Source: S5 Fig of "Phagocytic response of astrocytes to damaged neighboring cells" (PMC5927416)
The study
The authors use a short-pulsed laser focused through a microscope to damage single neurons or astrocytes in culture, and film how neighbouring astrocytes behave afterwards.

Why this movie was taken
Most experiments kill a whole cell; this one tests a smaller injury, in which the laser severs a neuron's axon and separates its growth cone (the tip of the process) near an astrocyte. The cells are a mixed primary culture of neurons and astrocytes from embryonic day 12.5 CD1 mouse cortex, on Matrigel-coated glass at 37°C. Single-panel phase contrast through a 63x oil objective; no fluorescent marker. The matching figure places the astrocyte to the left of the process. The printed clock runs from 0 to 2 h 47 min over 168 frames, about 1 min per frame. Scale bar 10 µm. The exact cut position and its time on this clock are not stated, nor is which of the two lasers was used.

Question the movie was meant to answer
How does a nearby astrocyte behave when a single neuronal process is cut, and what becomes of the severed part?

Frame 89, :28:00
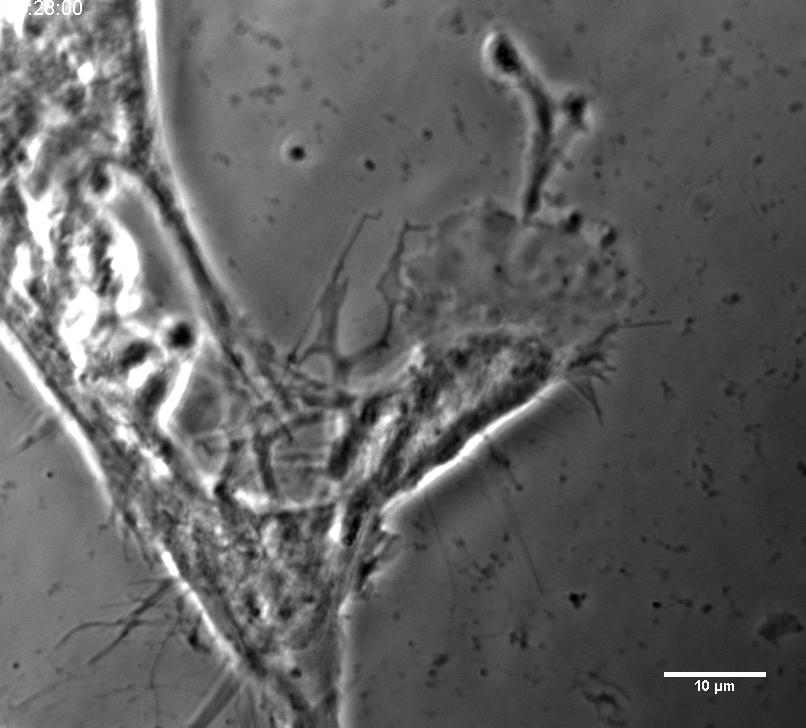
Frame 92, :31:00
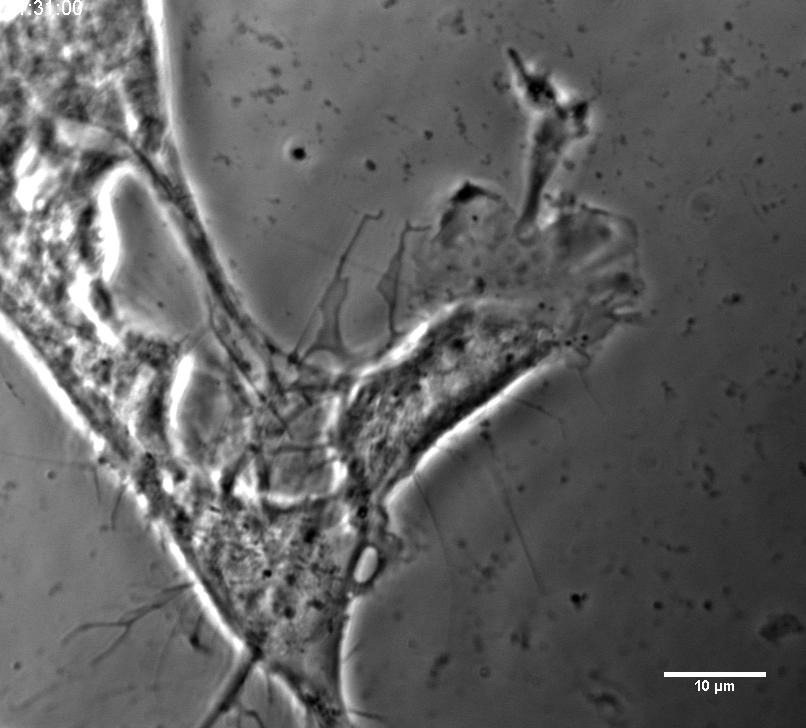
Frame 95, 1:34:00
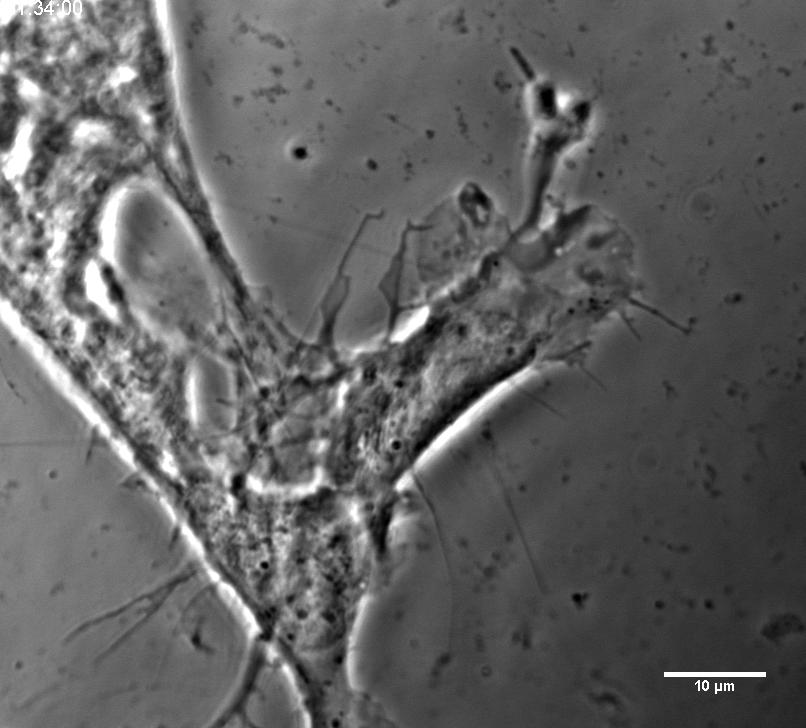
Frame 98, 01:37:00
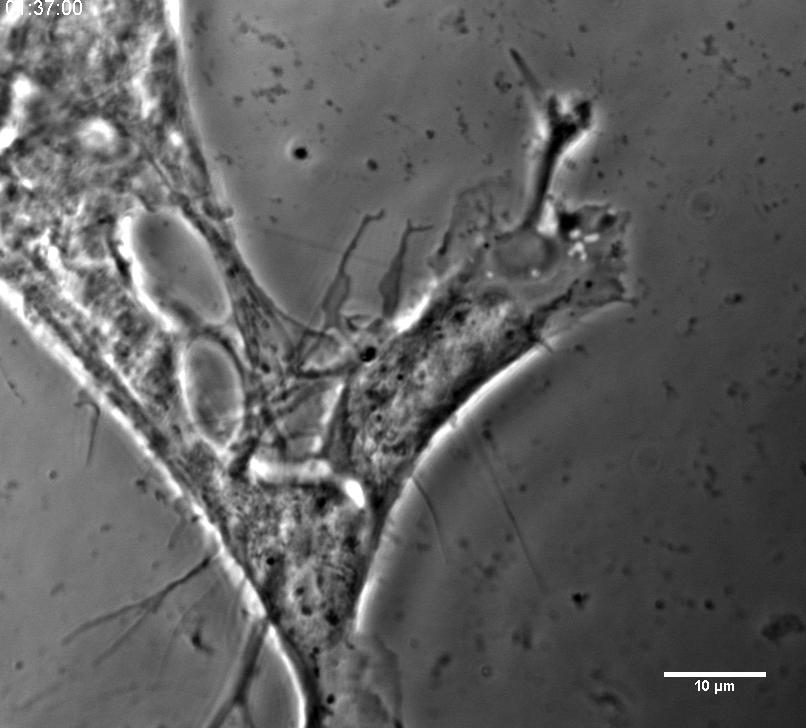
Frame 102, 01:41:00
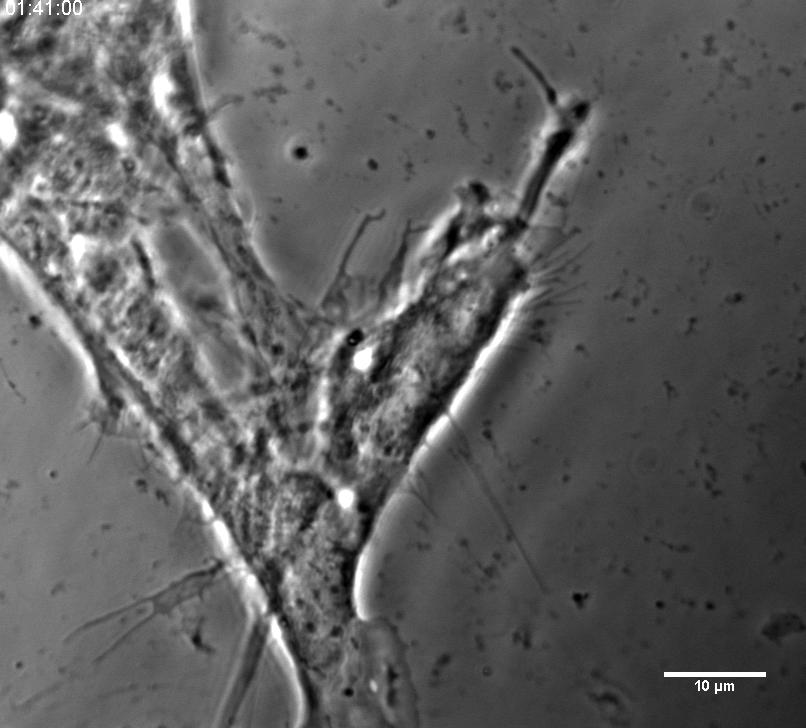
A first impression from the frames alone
The fragment's restless arm extension largely stops once the astrocyte holds it. Seen: from about 0:09 to 1:28 the fragment repeatedly extends and withdraws arms, some about 15 µm long, in changing directions. After contact at about 1:28 it contracts, then keeps one fixed outward spike and a thin shaft for more than an hour, with no comparable long arms in the sampled frames. Inference: contact may quench protrusion by adhesion signalling, by tension stretching the fragment into a cable, or by removing or covering its motile membrane. Simple energy exhaustion at a similar time is the main alternative. The fragment's 'survival' and its 'quiet phase' may therefore be partly set by the astrocyte.

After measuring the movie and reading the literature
Cut nerve tip stills once astrocyte holds it
In the one event filmed, a nerve-tip fragment cut off by a laser kept throwing out long arms for about 80 minutes, then contracted and nearly stopped within minutes of an astrocyte taking hold of it; whether the astrocyte caused this is untested.

First, the limits: this is one severed growth cone in one movie, and no severed growth cone without an astrocyte was filmed. The timing is seen; the cause is untested.

The fragment separates at frames 7-9 and for the next 80 minutes throws out and withdraws arms, some near 18 µm, in changing directions. At frames 88-89 an astrocyte's leading sheet meets the tip of one arm. The last free arms are seen at frame 88, and nothing of comparable length follows.

The first reader's observation holds in the full series. In a sector the astrocyte does not cover, changed area per frame is 30-34 µm² in three successive 20-minute windows, then 4.0 (frames 91-108) and near zero (frames 109-135), while empty sectors read zero over the transition. The best change point is frame 92, and every value in frames 24-88 exceeds every value in frames 95-168. Three details need correcting. The fragment contracts over minutes rather than stopping at once. The lasting spike looks like a retraction fibre with a pinned tip. And a small branch of about 5 µm grows at frames 154-161 as the astrocyte pulls back.

Some measurements cut the other way. Arms on the fragment's right were already fewer before contact (14, 12, then 5 of 20 frames), though those on the left rose (2, 7, 10). The overall downward trend was not significant, but with only 13 blocks. The dark area shrank without its centroid moving much toward the astrocyte.

I favour physical capture, at about even odds: while the free body shrinks, a pale bulb swells at the held end inside the lamella, and the remainder becomes a cable along the astrocyte's edge. Touch-triggered collapse and coincident exhaustion remain open. In S7, one intact growth cone kept protruding for about two minutes after touching an astrocyte, until its soma was lysed; that is too short and too different to decide.

The source paper reports that the detached growth cone stays active and is reached and engulfed, but in the passages read does not mention the arrest. It says no debris remains, although a shaft and spike are visible in its own final panel. The nearest outside paper opened, PMC3705140, describes growth cones that contract and leave retraction fibres. What is left as new is one timed example in a soma-less fragment held by an astrocyte.

Cutting many growth cones, half without astrocytes, and releasing some from the grip would settle it.

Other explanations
1. Contact signalling (collapse triggered by touch), about 20%. For: abrupt, minutes after touch; collapse on contact is a known behaviour. Against: in S7, 1 of 1 intact growth cones touched the astrocyte at about frames 27-31 and still threw out an arm and a fan-shaped lamella at frames 38-41, about 10 s per frame, until lysis near frame 42. Only about 2 minutes, and not severed, so weak. It can act together with capture.
2. Coincident exhaustion or death of the soma-less fragment, about 20%. For: no astrocyte-free severed growth cone was filmed; right-sector arms fell from 14/20 to 5/20 frames before contact. Against: total turnover shows no significant decline over the preceding 65 minutes (rho=-0.46, p=0.12, low power); the change point is 3-4 frames after touch; a small branch forms about 70 minutes later. Sudden failure on being gripped is not excluded.
3. Reverse order, about 5%: the fragment was settling, so the arm was steady enough to be caught. For: the lower arm is a fixed pillar from about frame 85. Against: other arms still move at frames 86 and 88.
4. Artefact (focus, drift, arms hidden under the lamella), about 5%: the left field stays open and empty sectors read zero over the transition, though arms beneath or above the focal plane could be missed.
The uncut sister growth cone also quietened, from about 100 to 20-30 µm² per frame from frame 8 onward. This is confounded by branch injury and by astrocyte contact with its shaft, so it decides nothing.

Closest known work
PMC5927416 (source, opened): same event; reports the active severed growth cone, contact and engulfment, not the arrest.
PMC3705140 (nearest outside paper, passages opened): NG108-15 growth cones collapse by 'pull retraction', leaving attached filopodia as straight retraction fibres. Same shape change; differs in being attached to a soma, with no astrocyte and no capture. It cites Kapfhammer and Raper 1987, collapse on contact with specific neurites (only the citation was seen).
PMC7481337 (opened, keyword passages): same laser-injury approach with astrocyte calcium; no growth-cone motility found in those passages.
PMC8585483 (abstract only): macrophages constrict targets during phagocytosis; not a motile neurite.
WHAT IS LEFT AS NEW: one timed example of such a collapse in a soma-less growth cone, starting as an astrocyte takes hold. Nine searches gave no report of it. Older work on isolated growth cones is known to me only from memory and was not tested.

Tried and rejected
A focus or drift artefact was rejected for the transition with registration and empty sectors; empty sectors are not clean after about frame 124. A run-down before contact was not significant in total turnover but is hinted at by the right-sector arm counts. The larger sector was rejected because the astrocyte enters it; its turnover rises again to 93.6 µm² in frames 139-152. The sister growth cone was rejected as a control because it is confounded. S2 has only astrocytes. S7 after lysis cannot serve, because lysis itself freezes the neurite. The centroid measurement did not show the body moving toward the astrocyte.

